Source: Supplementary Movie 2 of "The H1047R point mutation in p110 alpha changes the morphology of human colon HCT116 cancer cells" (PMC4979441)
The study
The authors compare human colorectal cancer HCT116 lines carrying only wild-type (WT) or only H1047R mutant (MUT) p110α, the catalytic subunit of PI3K, made by deleting one PIK3CA allele from the parental line. They ask whether the mutation affects cell shape, the actin cytoskeleton and migration.

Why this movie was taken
To follow living, unfixed cells without any directional stimulus. Movies 1 and 2 are cited together for WT and MUT cells; this one is most likely MUT, judged from that order, but no label gives the genotype. Cells were transfected with Lifeact-GFP (green, labels F-actin), so untransfected cells show no green. Confocal microscope, ×40 water objective. Three panels of the same field: left, GFP fluorescence; middle, transmitted light (DIC); right, overlay. Scale bar 10 µm. The matching figure legend says images were acquired over 20 min; 120 frames would be about 10 s apart if evenly spaced. No clock is printed.

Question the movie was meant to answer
What shape do these cells have, and where and how do their protrusions form and move over time?

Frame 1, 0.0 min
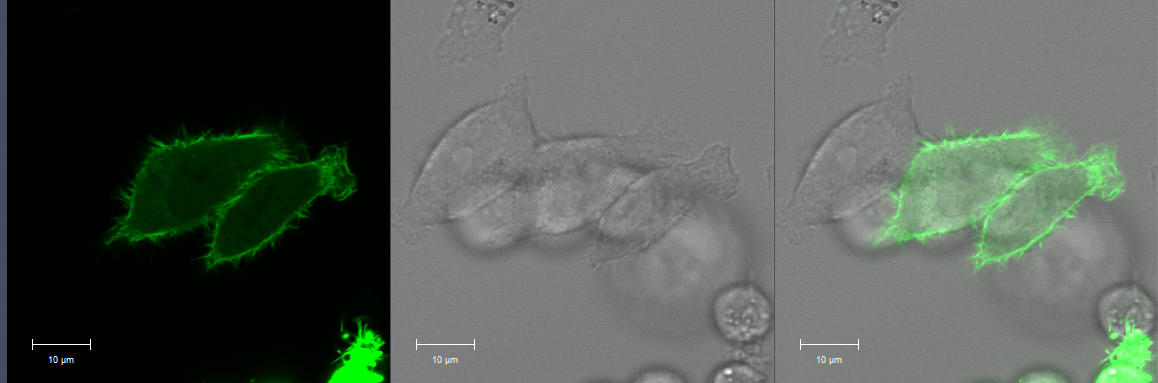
These are HCT116 colorectal cancer cells, whose outline depends on a thin actin cortex under the membrane and on the actin structures that push it outward. In many cell types, p110α makes PIP3 at the membrane, which helps activate Rac and drives branched, Arp2/3-built actin into lamellipodia and ruffles, while bundled filaments form filopodia. H1047R raises p110α's lipid kinase activity, so the experiment asks whether cells with the mutant enzyme polarise and protrude without an external cue. This field is probably mutant, but the genotype is not labelled.

Two neighbouring cells express Lifeact-GFP and are already elongated, the smaller about 30 µm long and 10 µm wide. Their F-actin is concentrated in the cortex, with no obvious stress fibres in this optical plane. Short, filopodia-like spikes project from much of both margins, including the border where the cells meet. Both cells are polarised. The smaller cell's end facing open substrate flares into a broad protrusion filled with folded, F-actin-rich ruffles, whereas its opposite end tapers to a spiky point. The larger cell has a thin, faintly labelled fan beside that flare, also visible in DIC, and it too tapers at its far end. The flare and fan are probably leading edges, though one frame cannot show whether they advance. Untransfected neighbours, some flattened and some rounded, appear only in DIC. A saturated, spiky cell nearby is a poor guide to normal behaviour, since high Lifeact levels can themselves alter actin.

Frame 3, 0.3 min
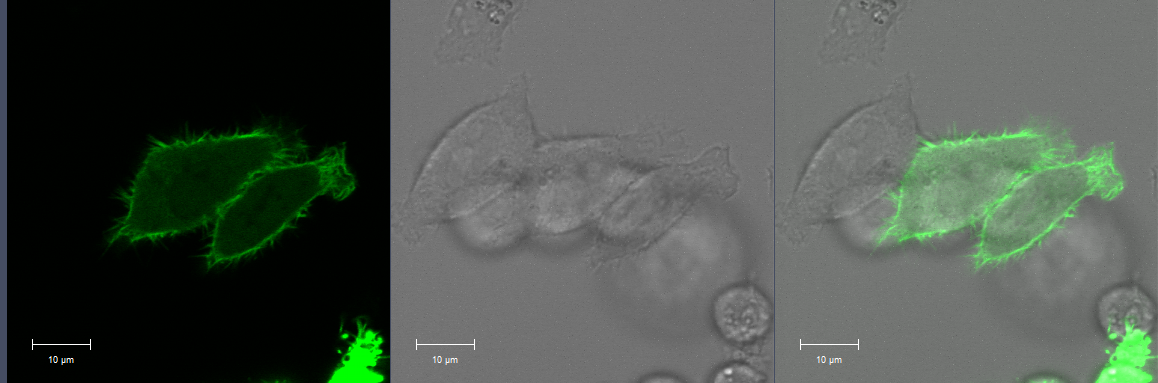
Over these 20 s both cells remodel actin at their margins while their bodies keep the same shape and position. In the smaller cell, the F-actin folds inside the flared end shift and re-form from frame to frame, but its outer edge does not measurably advance. That fits ruffling, in which newly built actin lifts or folds back instead of pushing the edge forward, probably because little of it is gripping the substrate. Calling this end "leading" therefore still rests on its shape.

In the larger cell, the thin fan is fringed with fine spikes. Several of these become more distinct or reach further out, suggesting filopodial growth, although thin spikes can also swing into the optical plane. Most spikes along the flanks persist with only small changes in angle or length, so the quickest remodelling is at the two cell ends.

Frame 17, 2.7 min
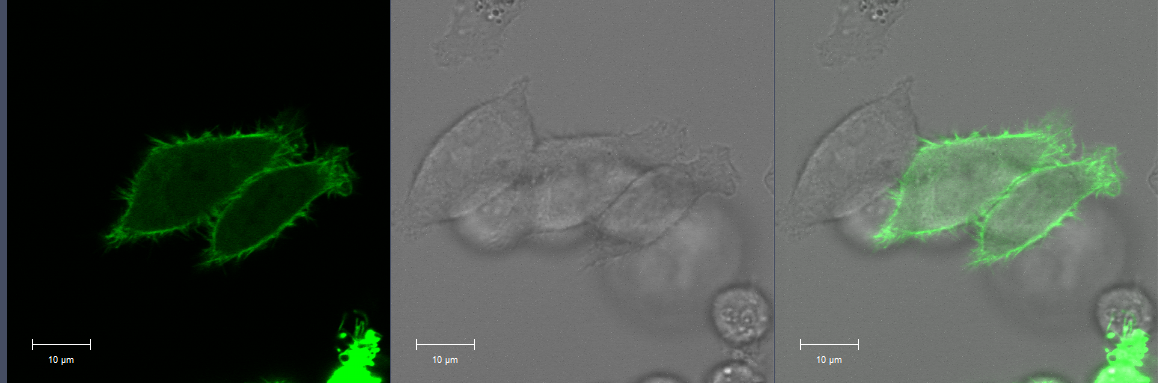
Over these 2.4 min both cells keep rebuilding actin at the same ends without moving their bodies, so their polarity is stable while the protrusions themselves turn over. In the smaller cell, the open, folded flare first gathers into a compact, F-actin-rich knob by about 1.5–1.8 min. A thinner sheet with fine spikes then spreads again from its upper corner by 2.4–2.7 min. The outermost edge gains no ground and the tapered end stays put, which strengthens the case for ruffling: new actin probably folds back before adhesions can hold it.

The larger cell's fan also persists, and by 2.7 min its F-actin forms curved folds near the margin as well as straight spikes, so this protrusion probably ruffles too. Along its free flank, several long spikes give way to shorter stubs, consistent with filopodial shortening, though the DIC suggests a slight focus shift that could hide their tips.

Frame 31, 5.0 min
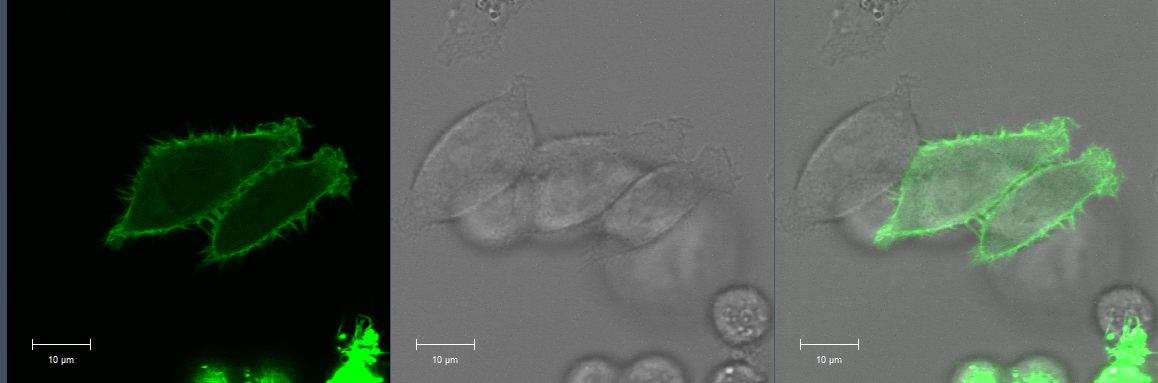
Both cells keep their polarity while continually rebuilding the actin that marks it, and the larger cell now changes most. Its thin fan fills with a dense F-actin meshwork between about 3.5 and 4.7 min, then by 5.0 min carries a bright, folded rim with a thin process at its outer corner. DIC already showed a fan there, so this is mostly actin accumulating and ruffling within an existing protrusion, with little net advance. The smaller cell's flare packs into a rounded, spike-fringed cap, again without carrying its body forward.

The flanks are active too: from about 3.9 min the smaller cell's free side bears longer, sometimes forked spikes, and the larger cell's stubs lengthen again, consistent with filopodial regrowth. Near the smaller cell's tapered end, the border opens slightly and F-actin strands bridge it. These could be retraction fibres or filopodial contacts. A small focus change may exaggerate these fine structures.

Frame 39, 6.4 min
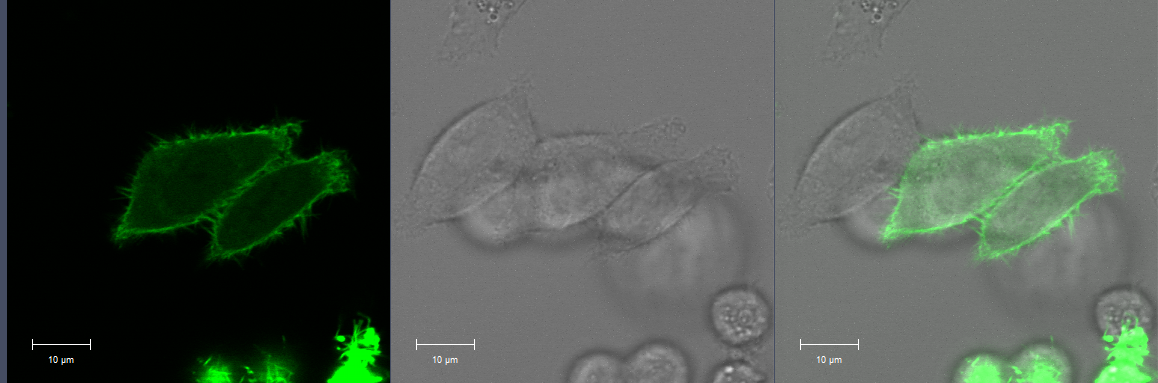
Both cells now pull in their tapered ends while actin keeps turning over at the opposite ends. The larger cell's tapered end draws back by about 1–1.5 µm, in small steps through the interval, and the smaller cell's by about 1 µm. The larger cell's fan also loses its folded rim, which thins to a smaller, spiky remnant. With rear ends withdrawing and no advance at the front, both cells shorten a little and are not yet migrating. Cortical myosin contraction and weakening adhesion probably contribute, though neither is labelled and a slight focus shift could hide part of the fan.

The smaller cell's cap loosens its rounded F-actin loops from about 5.5 min and bristles with finer spikes, again without net advance, as expected if ruffles collapse while filaments are rebuilt. On its free flank, a few spikes become a prominent long cluster from about 5.5 min that lasts to 6.4 min, consistent with filopodial growth or bundling. The strands across the intercellular gap persist too, which suggests that they are attached contacts or retraction fibres.

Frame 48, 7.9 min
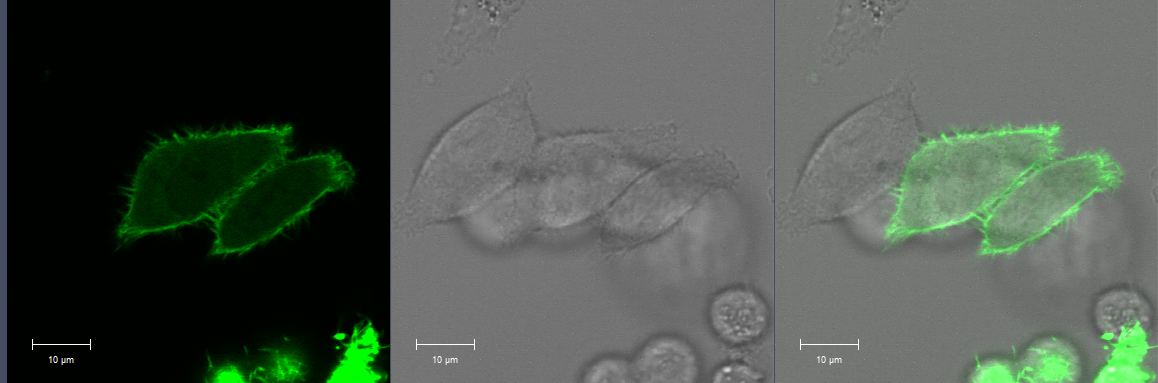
The smaller cell keeps retracting its tapered end, and both cells' opposite protrusions fold up and shrink rather than spread. The tapered end draws in by a further 1–1.5 µm, making roughly 2–2.5 µm since about 5 min. This happens without any advance of the cap, so the cell shortens rather than moves, as expected if rear adhesions release under cortical tension, though neither is labelled.

The bristly, open cap narrows and condenses from about 7.4 min, ending at 7.9 min with a curved F-actin rim around a more compact tip. This repeats its earlier swings between spread and gathered states. The larger cell's fan loses its outer folds and ends in a blunter, spiked corner; its DIC outline also appears 1–2 µm shorter, so some membrane has probably been withdrawn along with the actin. Its tapered end hardly withdraws in this interval.

The smaller cell's prominent flank cluster did not last: it shortens, splits into several finer spikes around 7.4–7.7 min, then shortens again, consistent with filopodial turnover within minutes. The strands bridging the intercellular gap outlast it, favouring attachment at both ends.

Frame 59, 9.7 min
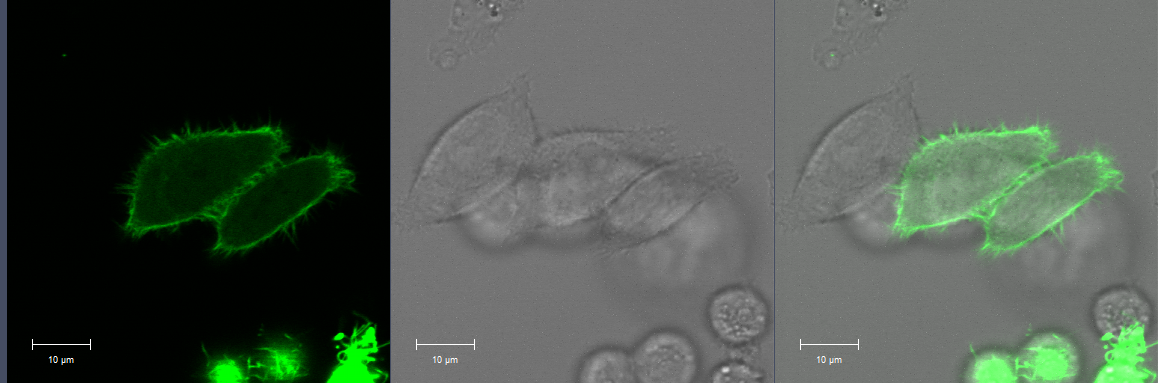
Both cells shift from folded ruffles toward finger-like protrusions while keeping their polarity and not migrating. In the smaller cell, the curved F-actin rim opens by about 8.7 min into radiating spikes, which are partly replaced by small curled loops at 9.7 min, with no net advance. Its free flank grows longer spikes from about 8.7 min, and one becomes a prominent forked process by 9.4–9.7 min. Its tapered end stops withdrawing by about 8.7 min and becomes a fringe of short spikes rather than a single point. A diffuse F-actin halo appears beyond that fringe from about 9.2–9.6 min, probably a thin protrusion lying just out of the optical plane.

The larger cell contracts a little further: its tapered end withdraws another 1–2 µm and becomes blunter. F-actin also recedes by 1–1.5 µm at the fan corner, but DIC still hints at membrane beyond it, so that end may be losing actin, or in-focus signal, more than area.

The contact between the cells is remodelled where it opens to the substrate. By about 8.9 min the separate strands at its mouth give way to a smooth, concave F-actin arc running from one cell to the other, while a ladder of short strands remains behind it. Such an arc suggests that the strands were gathered under tension at an attached contact.

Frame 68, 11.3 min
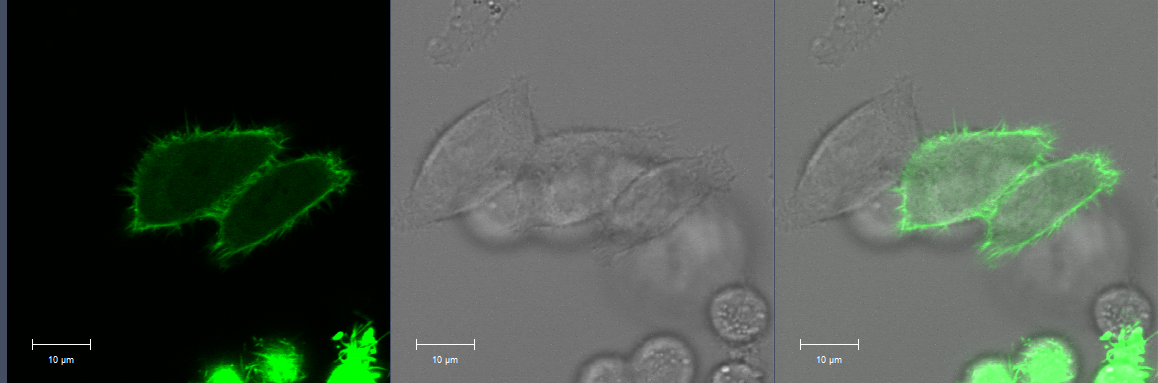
The smaller cell now builds protrusions at its tapered end, opposite the flared cap. The short fringe becomes a brush of near-parallel F-actin spikes, developing from about 10.3 min inside the diffuse halo, and the brush as a whole reaches only about 0.5 µm further out by 11.3 min. One thin spike extends 1–2 µm beyond it at about 10.6–10.9 min, then curls back into a loop. Filopodial growth is likely for that spike. The rest sharpens out of a blur, so existing fibres may partly be settling or coming into the optical plane. This end is nevertheless active, which weakens the reading of the flared end as a fixed leading edge.

Meanwhile, the cap's loops and spikes rearrange into a slightly more compact tuft, again without advance. The forked flank process swings toward the tapered end and splits, then shortens to stubs by about 11.3 min, so it lasted roughly two minutes. The larger cell's tapered end draws in by no more than about 0.7 µm as spikes along its adjoining margin become more distinct. The F-actin arc at the mouth of the contact and the strands behind it persist, so the pair remains joined while its free margins turn over.

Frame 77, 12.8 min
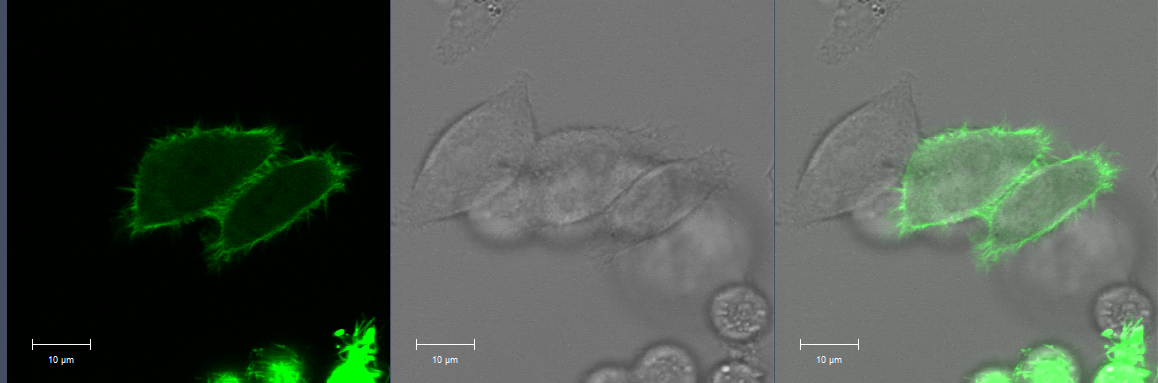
The smaller cell keeps both poles active, and its tapered end now both broadens and extends. The near-parallel brush spreads into a denser, splayed fringe from about 12.1 min, and its tips gain roughly 0.5–1 µm. Beside it, facing the intercellular gap, a small tuft of F-actin appears at about 12.3 min and grows over the next half minute into a curved, spike-edged outline. Its continuous growth from the cell's edge suggests a new thin ruffle or sheet. Local Rac-driven branching alongside bundled filaments would explain such a mix, though neither activity is labelled.

At the opposite end, the compact tuft opens into radiating spikes by about 12.1 min, and longer spikes appear on the adjacent free flank, again without carrying the body forward. The larger cell's tapered end stops withdrawing: from about 12.1 min a faint F-actin haze with distinct spikes spreads beyond its cortex. Some tall spikes on its free flank shorten. The haze could be a thin protrusion forming or one settling into the optical plane. The intercellular F-actin strands persist.

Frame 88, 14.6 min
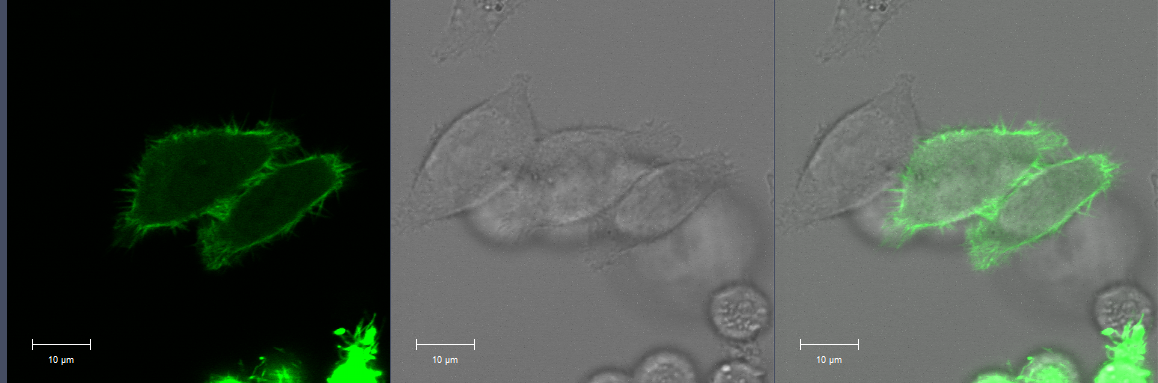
Both cells now spread sheet-like protrusions from ends that had been withdrawing. In the smaller cell, the curved outline at the tapered end persists, then the dark area it enclosed fills with an F-actin meshwork from about 13.4 min and is dense by 14.6 min, so it was probably the rim of a thin sheet. The end widens toward the intercellular gap while its outer tip gains only about 0.5 µm, as expected if branched assembly, perhaps PI3K- and Rac-driven, takes over from parallel bundles. The opposite cap shows no lasting advance or retreat, gathering briefly before spikes radiate again.

In the larger cell, the haze at the tapered end sharpens into a ribbed, spike-edged sheet by 14.6 min, with its F-actin reaching 1–2 µm further. Its fan also regains folded F-actin from about 13.8 min, mostly over membrane that DIC already showed. A small shift of the optical plane could reveal existing sheets, although the two tapered ends sharpen at different times, which a shift alone would not readily explain.

Along the shared border, F-actin strands near the smaller cell's new sheet pack into a dense patch of oblique strands by about 13.9 min, possibly interlocking filopodia at a cell–cell contact. Neither cell body migrates.

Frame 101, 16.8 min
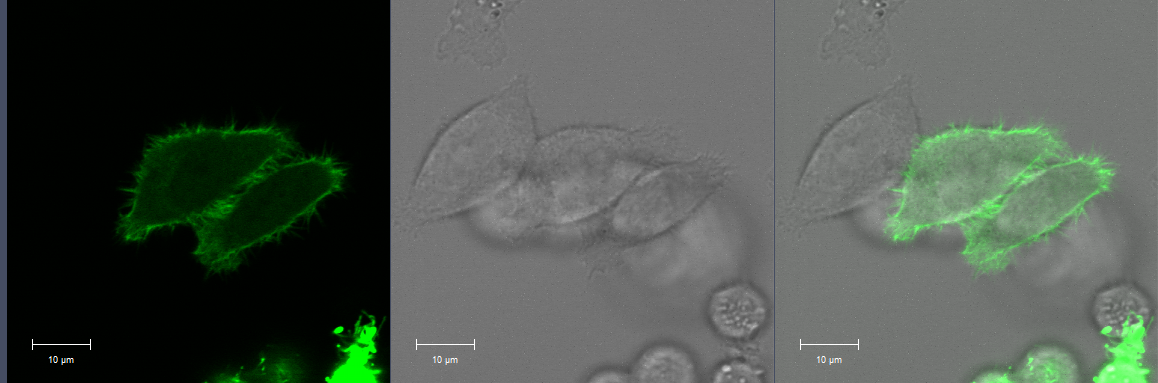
The smaller cell's two poles now change in opposite directions. The new sheet at the formerly tapered end widens by about 0.5–1 µm toward the gap and outward, while the opposite cap draws back by about 1–1.5 µm, mostly after 15.5 min. The sheet's dense F-actin loosens into a more fibrous meshwork fringed with short spikes, so a protrusion now lasts for minutes here instead of folding back, perhaps because it grips the substrate better. The cap opens into long radiating spikes by about 15.3–16.0 min, which shorten as its margin withdraws. Shared limits on actin, Rac activity or membrane could link the two poles, but their timing alone does not show that.

The larger cell's fan loses its curled, F-actin-rich rim from about 15.3 min and becomes a flatter, spike-edged sheet, consistent with ruffles settling or disassembling. The sheet at its opposite tip reaches furthest at about 15.3 min, then exchanges long spikes for a small blunt fringe. Along the shared border, the dense patch of oblique F-actin strands beside the smaller cell's sheet persists, while the strands nearer the fan become more distinct by 16.8 min. They may be interlocking filopodia at the contact. Neither body migrates.

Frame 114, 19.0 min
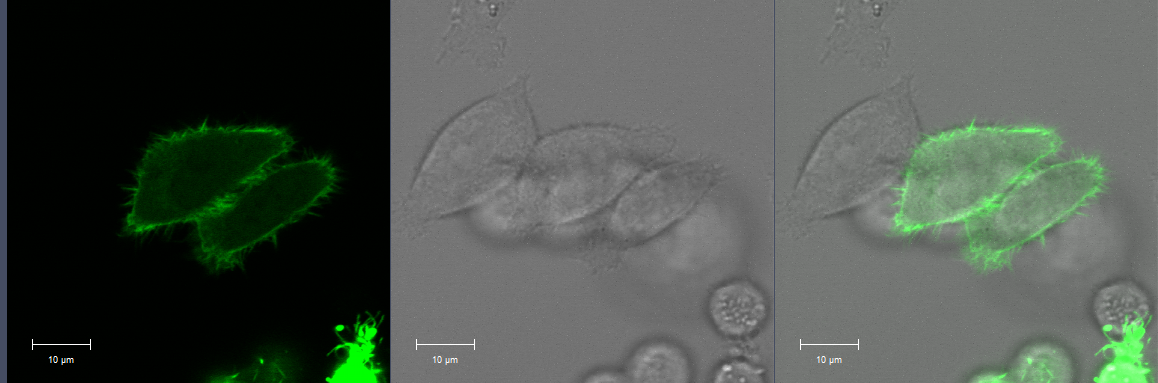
Both cells trim and smooth their margins, so the protrusions built in the last few minutes are being reorganised rather than converted into movement. In the smaller cell, the sheet at the formerly tapered end keeps its footprint, but from about 17.8 min its F-actin thins behind the gap-facing edge. This leaves a defined cortical rim there and a dense, fringed meshwork at the outer corner. Branched assembly is probably confined to that corner while older filaments disassemble behind it. The opposite cap shortens its spikes and keeps withdrawing, by about 1 µm more, until it steadies at about 18.5 min. On the free flank, one spike cluster fades by about 17.5 min and a new forked process appears from about 18.0–18.3 min, again showing minute-scale filopodial turnover.

The larger cell's fan loses its spiky edge and becomes a rounded tip with a straighter F-actin band along the adjoining free margin. Its tapered end narrows and pulls in by about 1 µm. A slight focus change could contribute to these small losses. The border's oblique strands persist, though fewer near the fan, and neither body migrates.

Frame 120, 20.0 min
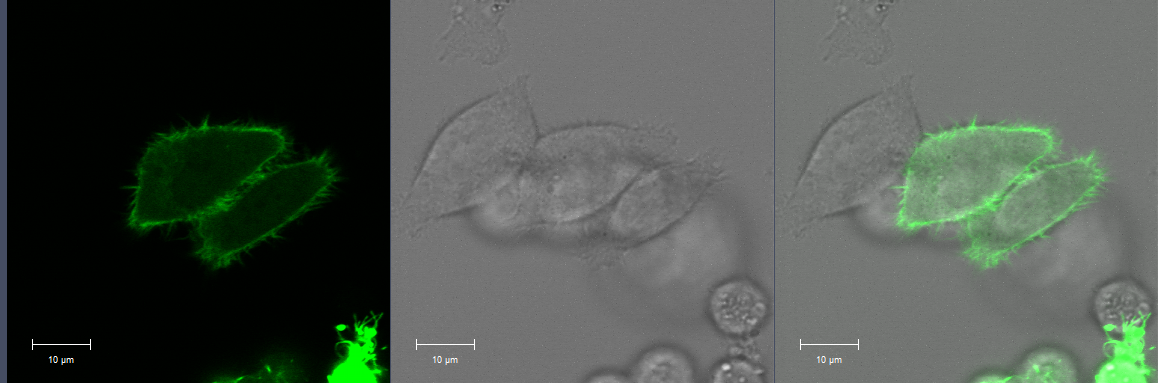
Both cells end the movie still elongated and remodelling actin at their ends without migrating. The larger cell tightens a little more: its tapered end draws in by about 1 µm, losing several spikes along the adjoining margin, and the rounded tip of its fan recedes by a similar amount. Cortical contraction or continued disassembly of the thin edge could do this, and neither is labelled.

In the smaller cell, the formerly tapered end keeps its dense outer corner. One long spike grows from it at about 19.2–19.5 min and is nearly gone by 20.0 min, another filopodial cycle of about a minute. The gap-facing F-actin rim becomes thinner and bows by 20.0 min as a faint sheet with fine filaments spreads beyond it into the gap, so this side is still protruding. The opposite cap holds its reduced position while a comb of near-parallel spikes lengthens along its free side. The forked flank process shrinks to a stub. The border strands persist.

This cell therefore supports two protrusive poles without an external cue, perhaps with neither gaining enough traction to dominate. Whether H1047R causes this needs the wild-type comparison.

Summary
These cells' protrusions depend on actin assembled beneath the membrane: branched networks spread into sheets and ruffles, bundles form spikes, and adhesion and contraction determine whether they hold. In many cells, PI3K feeds this through PIP3 and Rac.

Both Lifeact-GFP cells stay elongated for 20 min, with a strong cortex and active ends. The smaller cell's flared cap gathers and reopens repeatedly (about 1.5–2.7, 7.4–8.7 and 12.1 min) without advancing, then withdraws 2–3 µm, nearly all between 15.5 and 18.5 min. Its opposite end retracts about 2.5 µm between 5 and 8.5 min, sprouts spikes from about 10.3 min, and fills with a meshwork by 14.6 min. It finishes broader, with its tip roughly where it began. The larger cell's fan gains and loses ruffles (about 5 and 14 min). Its tapered end withdraws until about 11 min, puts out a sheet by 14.6–15.3 min, then withdraws again, for a net loss of about 4 µm. Neither body clearly migrates. A slight focus change makes micrometre changes uncertain.

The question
The movie answers the shape and protrusion question partly. The labelled cells are elongated, tapering spindles or polygons, about 30–37 µm long at the start, as 0.0 min shows best. Ruffles and thin sheets form mainly at the ends, while filopodia-like spikes line most margins and turn over within a minute or two. Cap and fan ruffling is clear at 0.0 and 5.0 min, spikes at 9.7 min, and the second pole's sheet at 14.6 and 20.0 min. The unlabelled flat neighbour is also tapered, so Lifeact alone probably does not cause this shape. In companion Movie 1, presumably WT, cells form more compact, rounded clusters with a short fringe around most of the free margin and thin, straight F-actin at the contacts. That contrast fits a report that H1047R changes HCT116 shape and increases filopodia, although it also describes less actin polymerisation [PMC4720881]. One field per movie and no genotype label cannot establish an effect of H1047R.

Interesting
The smaller cell's protrusive activity shifts toward its formerly tapered end, and the cap withdraws only after the new sheet is dense. The poles may compete for Rac, actin or membrane. I am fairly confident of the order, but not of competition. DIC already hints at membrane at that end at 0.0 min, and its actin first appears as a blur. PIP3 and Rac reporters in longer z-stacks, with acute p110α inhibition, could test this.

F-actin strands bridge the intercellular gap and outlast flank spikes. Those at its mouth become a smooth arc by about 8.9 min, and a dense patch of oblique strands forms by about 13.9 min. They could be interlocked filopodia maturing into junctions, or retraction fibres. I have moderate confidence in their persistence, little in their identity. E-cadherin imaging with differently coloured neighbours could separate these.

The larger cell shortens by roughly 5 µm without clearly moving its body. This could reflect myosin contraction, weakened adhesion or light stress; shortening is likely, its cause open. Myosin and paxillin reporters, ROCK inhibition and lower light doses would help.

